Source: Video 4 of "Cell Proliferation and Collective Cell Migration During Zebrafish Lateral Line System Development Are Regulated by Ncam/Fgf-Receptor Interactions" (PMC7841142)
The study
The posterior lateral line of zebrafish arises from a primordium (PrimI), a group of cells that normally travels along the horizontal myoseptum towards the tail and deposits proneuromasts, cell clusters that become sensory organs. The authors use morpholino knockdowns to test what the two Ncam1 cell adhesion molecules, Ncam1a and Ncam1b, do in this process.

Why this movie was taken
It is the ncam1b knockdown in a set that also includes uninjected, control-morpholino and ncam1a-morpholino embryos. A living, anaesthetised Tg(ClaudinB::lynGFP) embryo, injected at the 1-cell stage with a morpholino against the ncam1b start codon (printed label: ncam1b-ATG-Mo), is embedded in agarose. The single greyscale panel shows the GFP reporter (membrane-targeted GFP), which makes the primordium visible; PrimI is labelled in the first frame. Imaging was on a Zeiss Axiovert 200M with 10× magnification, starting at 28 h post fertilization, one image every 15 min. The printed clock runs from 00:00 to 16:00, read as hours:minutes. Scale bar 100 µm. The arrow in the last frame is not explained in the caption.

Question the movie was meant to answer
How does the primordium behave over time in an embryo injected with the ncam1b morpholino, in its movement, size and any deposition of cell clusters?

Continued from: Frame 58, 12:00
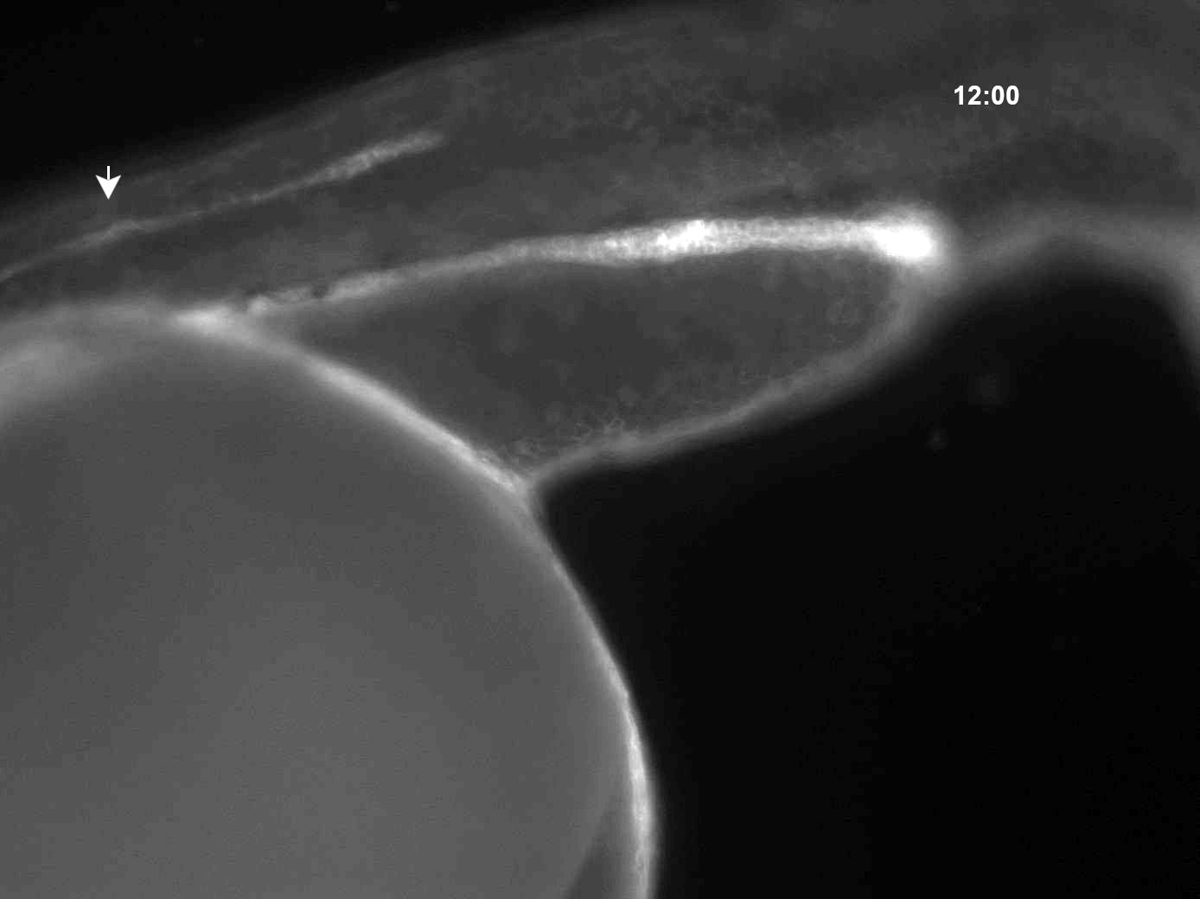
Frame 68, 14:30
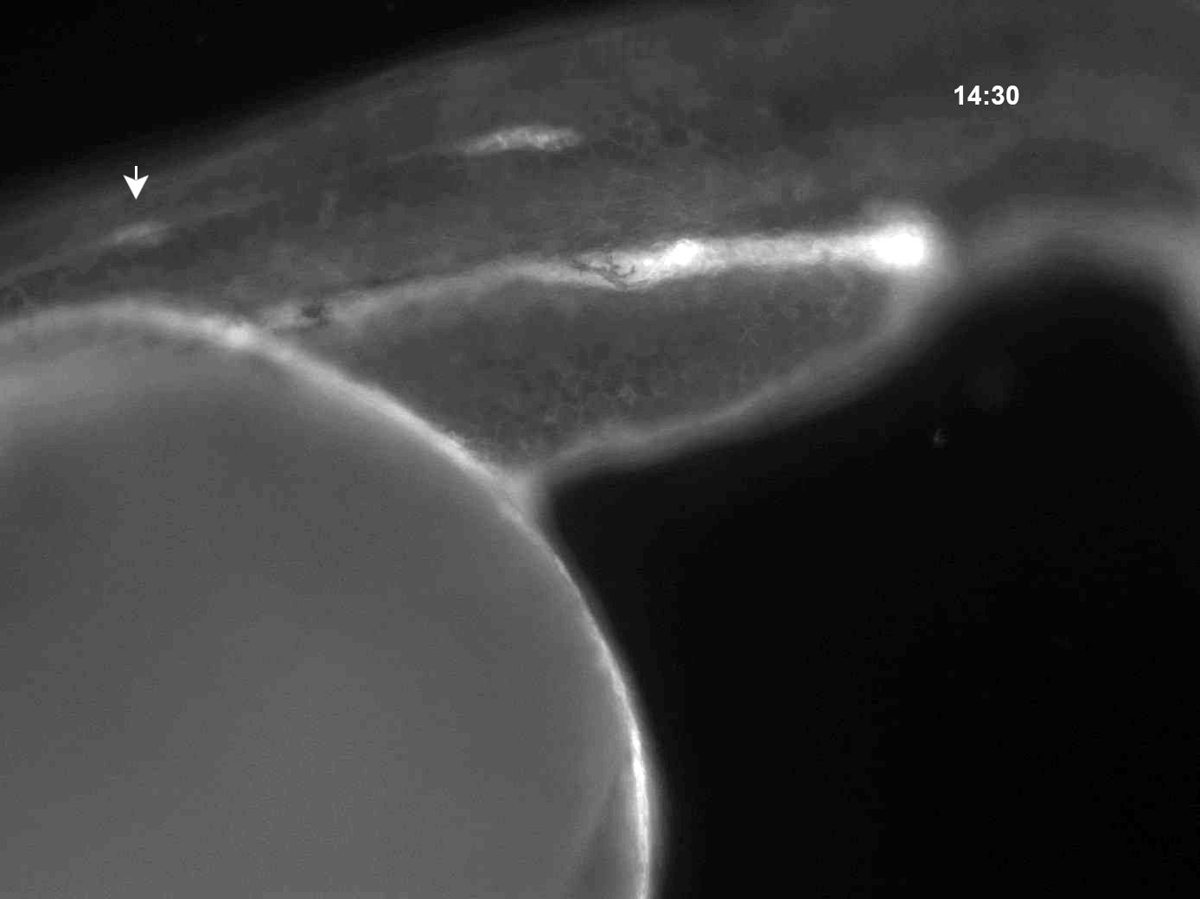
PrimI now travels as one compact, self-contained group instead of stretching into a ribbon. Its front paused briefly, with little gain until 12:30, then advanced fairly steadily to roughly 105 µm in 2.5 h. Its pace after the pause, nearly 50 µm/h, is below that of the uninjected sibling in this series (about 73 µm/h) but matches the average of the control-morpholino embryo (about 46 µm/h), so in this phase migration is close to normal for an injected embryo. The rear kept pace with the front, so the dense part stayed about 90 µm long, and followers and leaders appear well coupled with Ncam1b reduced. The group remains small and short of the probable cloaca, and leaves no second cluster.

The marked cluster crept forward slightly, then held its place from about 13:15 while its cells gathered into a small, distinct knot. This argues against my earlier suggestion that it was dispersing or dying, and suggests late settling as a proneuromast: control clusters also elongate, drift and then round up, but within two to four hours of their labelling, not six. Rosette organisation cannot be resolved.

The strand between them has thinned almost to invisibility, probably stretched interneuromast cells; loss of focus could also hide it, so a break is unproven.

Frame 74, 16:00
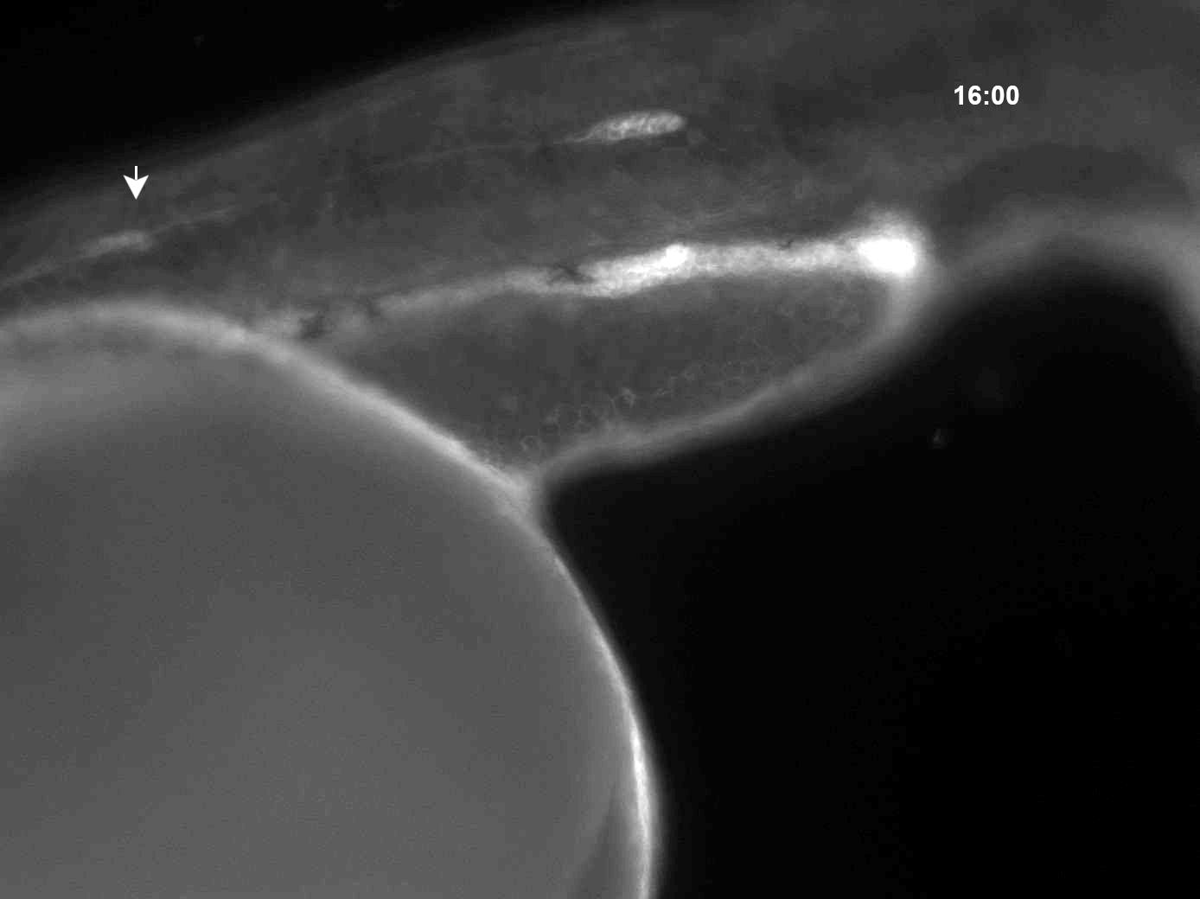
PrimI keeps up its steady run to the end of the movie: the front advances roughly 80 µm in 1.5 h at a nearly even pace, easing slightly at the end. That is about 55 µm/h, between the averages of the control-morpholino embryo (about 46 µm/h) and the uninjected sibling (about 73 µm/h). The dense group stays short and its rear keeps up, so reduced Ncam1b still permits coordinated traction and guidance, or the knockdown is incomplete.

The arrowed cluster makes no tailward progress and remains a small, slightly elongated knot, which supports settling but not mature rosette organisation. A fine strand is visible behind PrimI and beside the cluster, so the link may persist, though its middle is too faint to prove continuity.

The control embryos of this series have four or five marked clusters by the end of their movies, and the sibling's primordium has long passed the end of the pronephric duct. At about 44 h post fertilization this one is still short of the probable cloaca with one cluster left. Since its current pace is near normal, the shortfall comes mainly from its late, anterior starting position and the earlier stalls. Reduced Ncam1b thus accompanies delayed migration and sparse deposition, perhaps because few cells are available; general morphant delay remains possible.

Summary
PrimI is a cohesive migrating cell group. From other work, leading cells follow Cxcl12a while FGF signalling organises trailing cells into rosettes for deposition. In this ncam1b morphant, PrimI began small and far anterior, about 110 µm long, half the length and about a third of the outlined area of the control-morpholino primordium at the same clock time. It migrated in stalls and sprints until about 12:30: slowly until about 05:00, quickly to about 07:30, with a long pause from 09:00 to 10:30, then another sprint. The fastest bursts, around 07:00 and 12:00, briefly exceeded 100 µm/h. During sprints leaders drew out into a point; during stalls the group usually rounded up. Afterwards it advanced more steadily, at about 50 µm/h, as a compact group. The front travelled roughly 650 µm in 16 h, averaging about 40 µm/h.

One small cluster was labelled as deposited at 06:45. It drifted on tailward by roughly 125–140 µm, thinned around 11:00–12:00, then gathered into a stationary knot from about 13:15. Suspected fragmentation was never seen as separate pieces. A fine trail extended behind the migrating group and remained partly visible at 16:00. PrimI ended short of the probable cloaca.

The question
PrimI keeps migrating tailward, intermittently and then more steadily. Its dense outline is similar at 05:00 but only about half as large after the cluster has left, and ends about 80 µm long, so the group shows no regrowth, although cell number cannot be counted. It leaves one small cluster that settles late, with no second deposition; the control embryos of the series mark four or five.

Compared with those controls, mean speed is only partly reduced: the control-morpholino embryo averages about 46 µm/h over 12 h and the uninjected sibling about 73 µm/h; published controls reach 88 µm/h (PMC6704158). The clearest differences are small size, a late anterior start, repeated early stalls and sparse deposition. A second ncam1b morphant of the series also starts far anterior and marks only one cluster, but its primordium strays toward the duct, which this one does not. The movie answers the descriptive question clearly for movement and cluster number, and partly for size and rosette organisation. The causal question stays open: a few embryos without a rescue cannot separate loss of Ncam1b from general delay or morpholino toxicity, or link small size to reduced division.

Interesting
First, migration stalls repeatedly, then becomes steadier after about 12:30. Stalling is not purely a knockdown trait: the control-morpholino primordium also slows to about 23 µm/h and rounds up from about 07:30 to 10:00, just after leaving its second cluster. The morphant, however, also stalls before any deposition. A smaller load, freedom from the trailing cluster, fading morpholino or better substrate could explain the later steadiness. The change is fairly certain, its cause is not. Cutting the strand early by laser, measuring Ncam1b over time and tracking cells would help.

Second, the cluster travels tailward after separating from the leaders, partly while they stand still, and later gathers into a knot. Control clusters do this too, but move only about 35–65 µm and stop within two to four hours, against about six hours here, so settling looks prolonged and not absent. Its cells may retain motility before settling, though strand tension could contribute. I am confident of the movement, unsure of the mechanism. Strand ablation, confocal tracking and a Cxcr4b/Cxcr7b or FGF reporter could distinguish these.

Third, the pronephric duct shifts headward unevenly against a nearly stationary yolk edge, as in known collective pronephric migration, which starts at about 29 h post fertilization and runs toward the proximal end of the nephron (PMC3399848). I am moderately sure, because embryo straightening and cloacal remodelling could contribute. Tracking duct cells against somites, with and without blocked pronephric flow, in controls and morphants, would test whether Ncam1b matters there.

